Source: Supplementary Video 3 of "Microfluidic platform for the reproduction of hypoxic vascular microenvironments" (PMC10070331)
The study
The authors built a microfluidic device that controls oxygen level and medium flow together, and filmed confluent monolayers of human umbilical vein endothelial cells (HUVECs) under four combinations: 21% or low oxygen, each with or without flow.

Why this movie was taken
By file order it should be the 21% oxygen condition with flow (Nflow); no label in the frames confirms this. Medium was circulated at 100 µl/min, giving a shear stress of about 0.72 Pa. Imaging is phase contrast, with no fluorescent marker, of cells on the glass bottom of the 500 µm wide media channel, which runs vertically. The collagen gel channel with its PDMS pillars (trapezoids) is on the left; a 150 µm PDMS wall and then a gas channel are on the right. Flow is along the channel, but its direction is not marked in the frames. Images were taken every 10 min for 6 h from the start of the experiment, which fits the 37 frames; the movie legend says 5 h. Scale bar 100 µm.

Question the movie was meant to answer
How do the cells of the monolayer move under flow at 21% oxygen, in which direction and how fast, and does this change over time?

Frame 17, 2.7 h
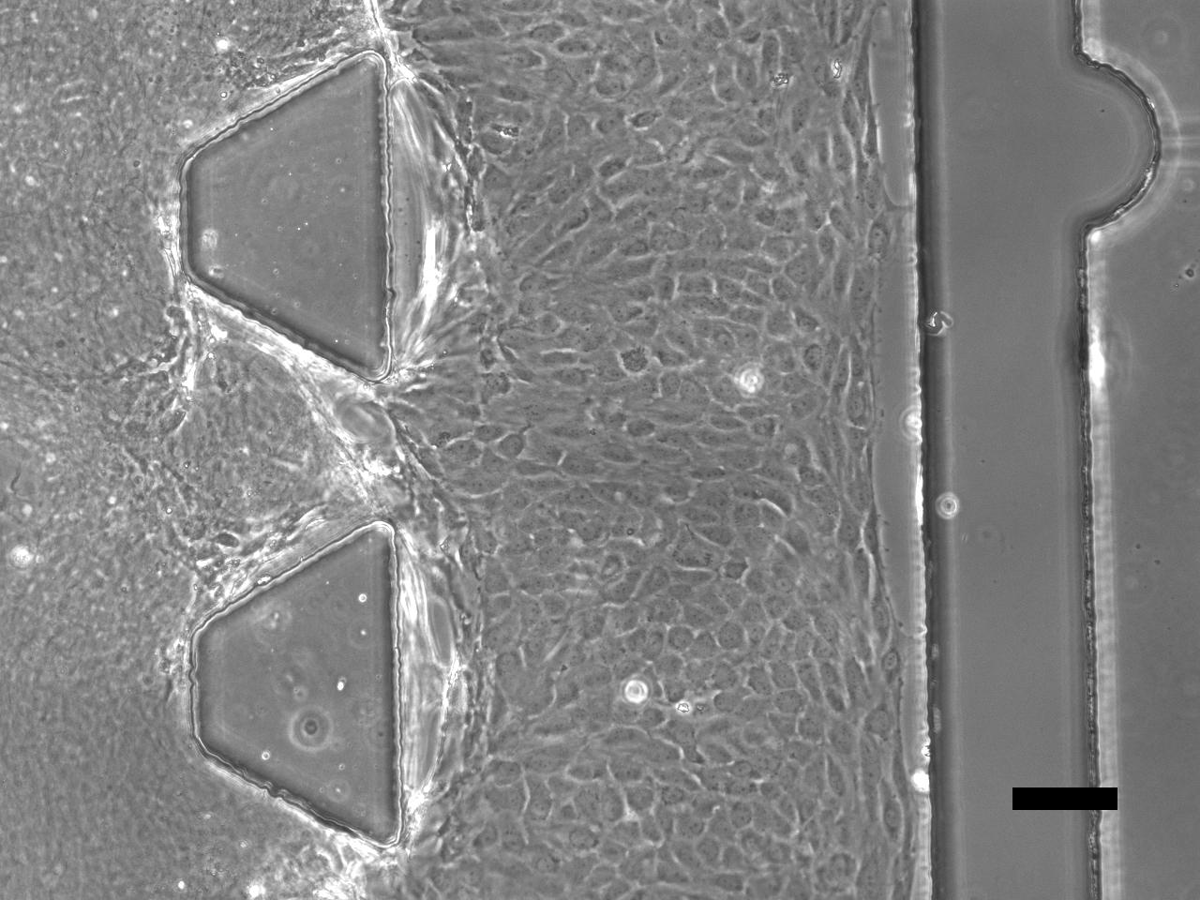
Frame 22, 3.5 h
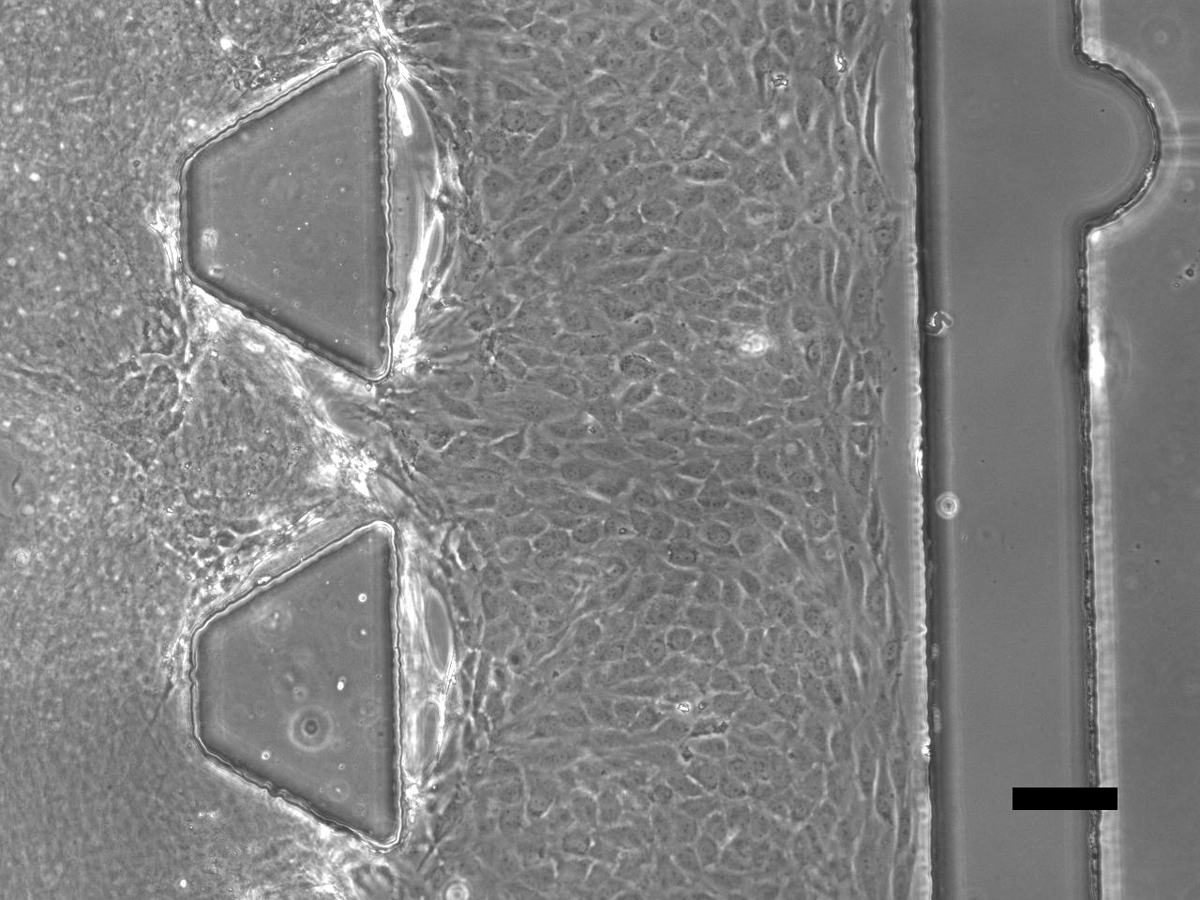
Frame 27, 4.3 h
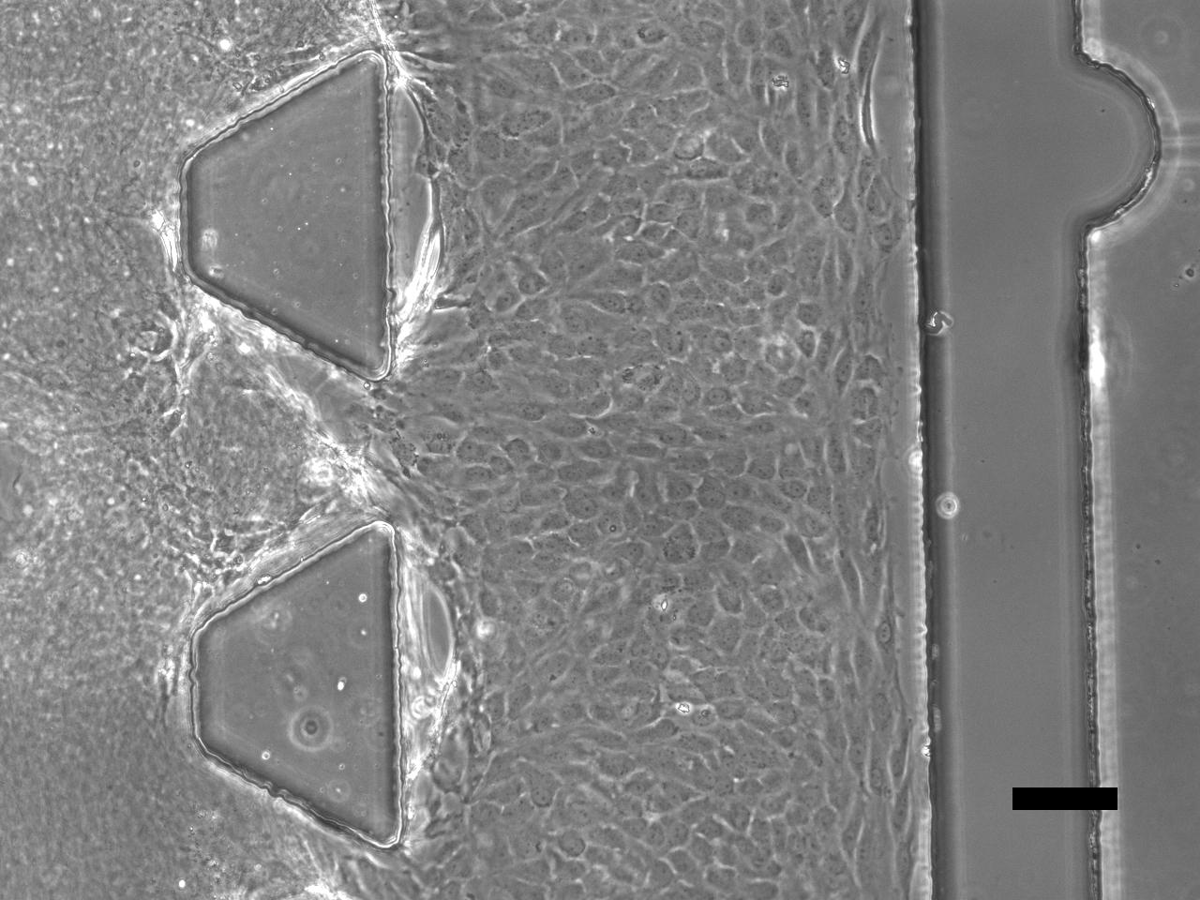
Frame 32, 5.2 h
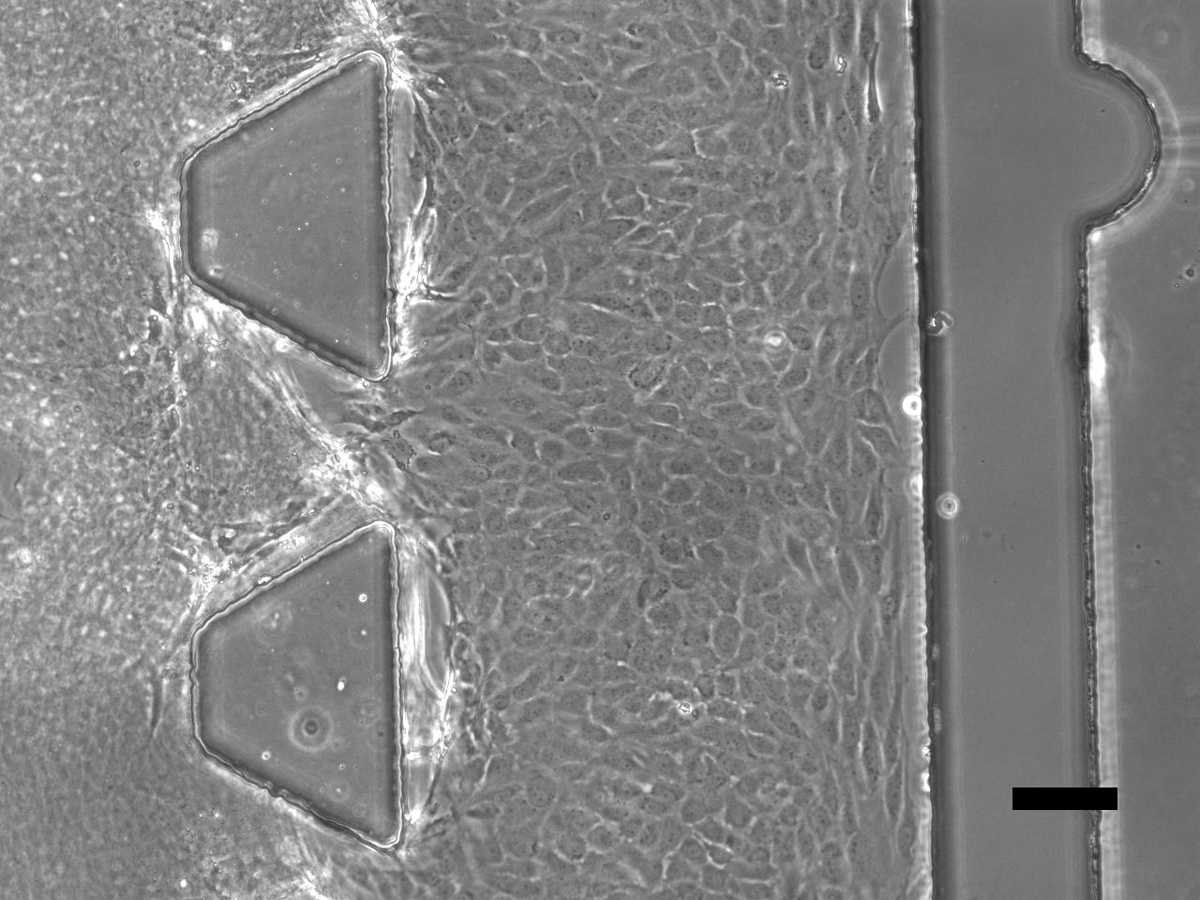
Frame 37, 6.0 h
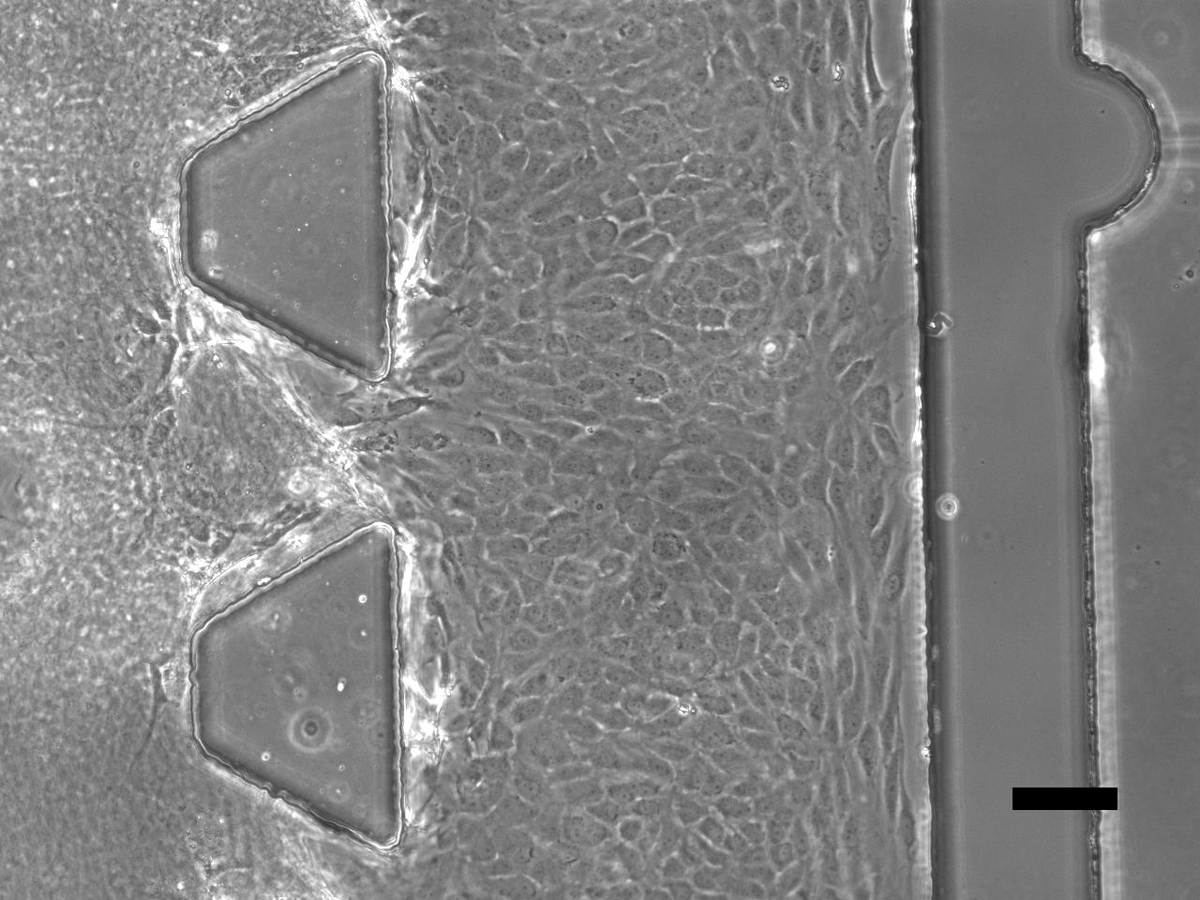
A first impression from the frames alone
The sheet may be widening toward both sides rather than simply migrating to the gel. The mid-channel sheet creeps toward the gel, yet the opposite margin advances toward the PDMS wall and largely fills a bare strip up to 45-50 µm wide. Cells also fill in beside the pillars. No clear daughter pair is reported. Motion in two opposite directions implies that cells are spreading to cover more area, or that the wall-side cells separate mechanically from the rest. The gelward drift could then be one side of an expansion and not directed migration.

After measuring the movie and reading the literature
Cell sheet edge refills gaps, sheet not widening
In one film expected to show vessel-lining cells under flow at normal oxygen, the sheet first pulled away from a channel wall and then, for under two hours, the cells beside the bare gaps moved back toward the wall while the rest kept creeping the other way without measurable spreading.

The first reader saw cells moving both ways across the channel and asked whether the whole sheet is widening. What could not be tested comes first: true cell areas, forces and a second field under the same condition. One result also limits my own reading: wallward motion beside the gaps does not last. In frames 25-37 only 6 of 12 blocks still move wallward, and only 3 of 6 tracked features ended nearer the wall.

After correcting drift against static PDMS, the sheet creeps gelward at about 2 µm/h, nearly uniformly between 90 and 420 µm from the wall, in frames 14-37. An expanding sheet would show a gradient there. The measured gradient is -0.13 %/h (95% -0.52 to +0.31), and a synthetic stretch of 0.6 %/h was recovered in full. Weak expansion below about 0.3 %/h remains possible.

The velocity does change sign, but only beside gaps. In frames 15-25, 12 of 12 row blocks 25-70 µm from the wall beside the two gaps move wallward, at about +2 µm/h. On the lower wall, where the sheet already touches the PDMS, 0 of 6 do, and their mean is -3.0. Blocks overlap and come from one field, so this is one internal comparison, not 18 independent events. It still argues against drift and against global widening. Thin cover spreads from front-row cells over the strip. Detected middle-gap area falls from 3,859 µm² to none by frame 28, with 442 at frame 37; this is a lower bound, and the upper gap is still partly open.

The still-frame list missed what came first. In frames 3-15, 18 of 18 wall-side blocks moved away from the wall, at zone means of -4 to -9 µm/h. Gaps were already partly present at frame 1, and focus changed during this time, so exact speeds are insecure. Later wallward motion is partial recovery of lost ground.

The source paper contains parts. Fig S6 shows inward right-edge vectors at 0.5-1 h and Fig S9a a persistently negative vx in Nflow. Figs 4, 5, S7, S8 and S10 do not analyse the margin, and S7 shows no uniform edge retreat under hypoxic flow. None of the three other movies shows the combined motion.

Free-edge closure by HUVECs is known (PMC4776176). I conclude, at about 80%, a local gap refill on a near-rigid gelward drift. That flow caused the retreat, and that lamellipodia drove the refill, is untested.

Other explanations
(a) Whole-sheet widening, the reader's idea (about 5%). For: opposite directions at gaps and mid-channel. Against: interior gradient -0.52 to +0.31 %/h, where about 0.6 would be needed to go from 0 near the wall to -2 µm/h across the interior; lower wall gelward in 6 of 6 blocks. Mid-channel blob counts do not fall late (279-300), but they depend on focus. A weak expansion below about 0.3 %/h is not excluded.
(b) Local mechanical separation or tension release of wall-side cells (about 12%). For: stretch between the gap-edge cells and the bulk within about 100 µm of the wall, and wallward motion that fades. Against: no tear seen behind the front row in the frames viewed. No force data, so it is not excluded.
(c) Filling by divided or settling cells (about 3%). Front-row cells are seen covering the strip; bright rounded bodies drift by the wall and their fate was not followed.
(d) Drift or focus artefact. Weakens speeds before frame 14. It cannot give opposite signs in different zones of the same registered frames.

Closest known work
NEAREST: PMC4776176 (opened, passages): HUVEC sheets freed from a PDMS blocker advance at about 30 µm/h with leader cells and lamellipodia. Same: free-edge closure, JPIV velocities. Differs: imposed large edge, no flow in the passages read, far faster than the 1-4 µm/h here. Left as new: a small gap enlarged by the sheet's own retreat, then refilled while the bulk moves the other way.
PMC10070331 (opened, source): same movie; plots negative mean vx and early edge vectors, no gap analysis seen.
PMC13731646 (opened, passages): monolayers under shear gradients migrate against flow with acute rises in traction and monolayer stress at onset. A possible cause of the retreat; differs in impinging jet, microvascular cells, no side-wall gap in the passages read.
PMC5990758 (abstract only): front density sets cell and wave velocity.
PMC10908842, PMC8475594 (abstracts only): oxygen-dependent endothelial collective migration; no wall gaps in the text shown.

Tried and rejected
First PIV over all movies gave no output and was replaced. Two gap-edge detectors failed because wall fringe counted as texture; the conservative mask misses the upper gap. Blob counts and texture frequency are focus-sensitive proxies and not used as proof. Video 1 wall fit was irregular and its pillar residual up to 1.9 px, so its near-wall values are weak. Idea of a steady wallward advance through frame 37 rejected: 6 of 12 blocks late.

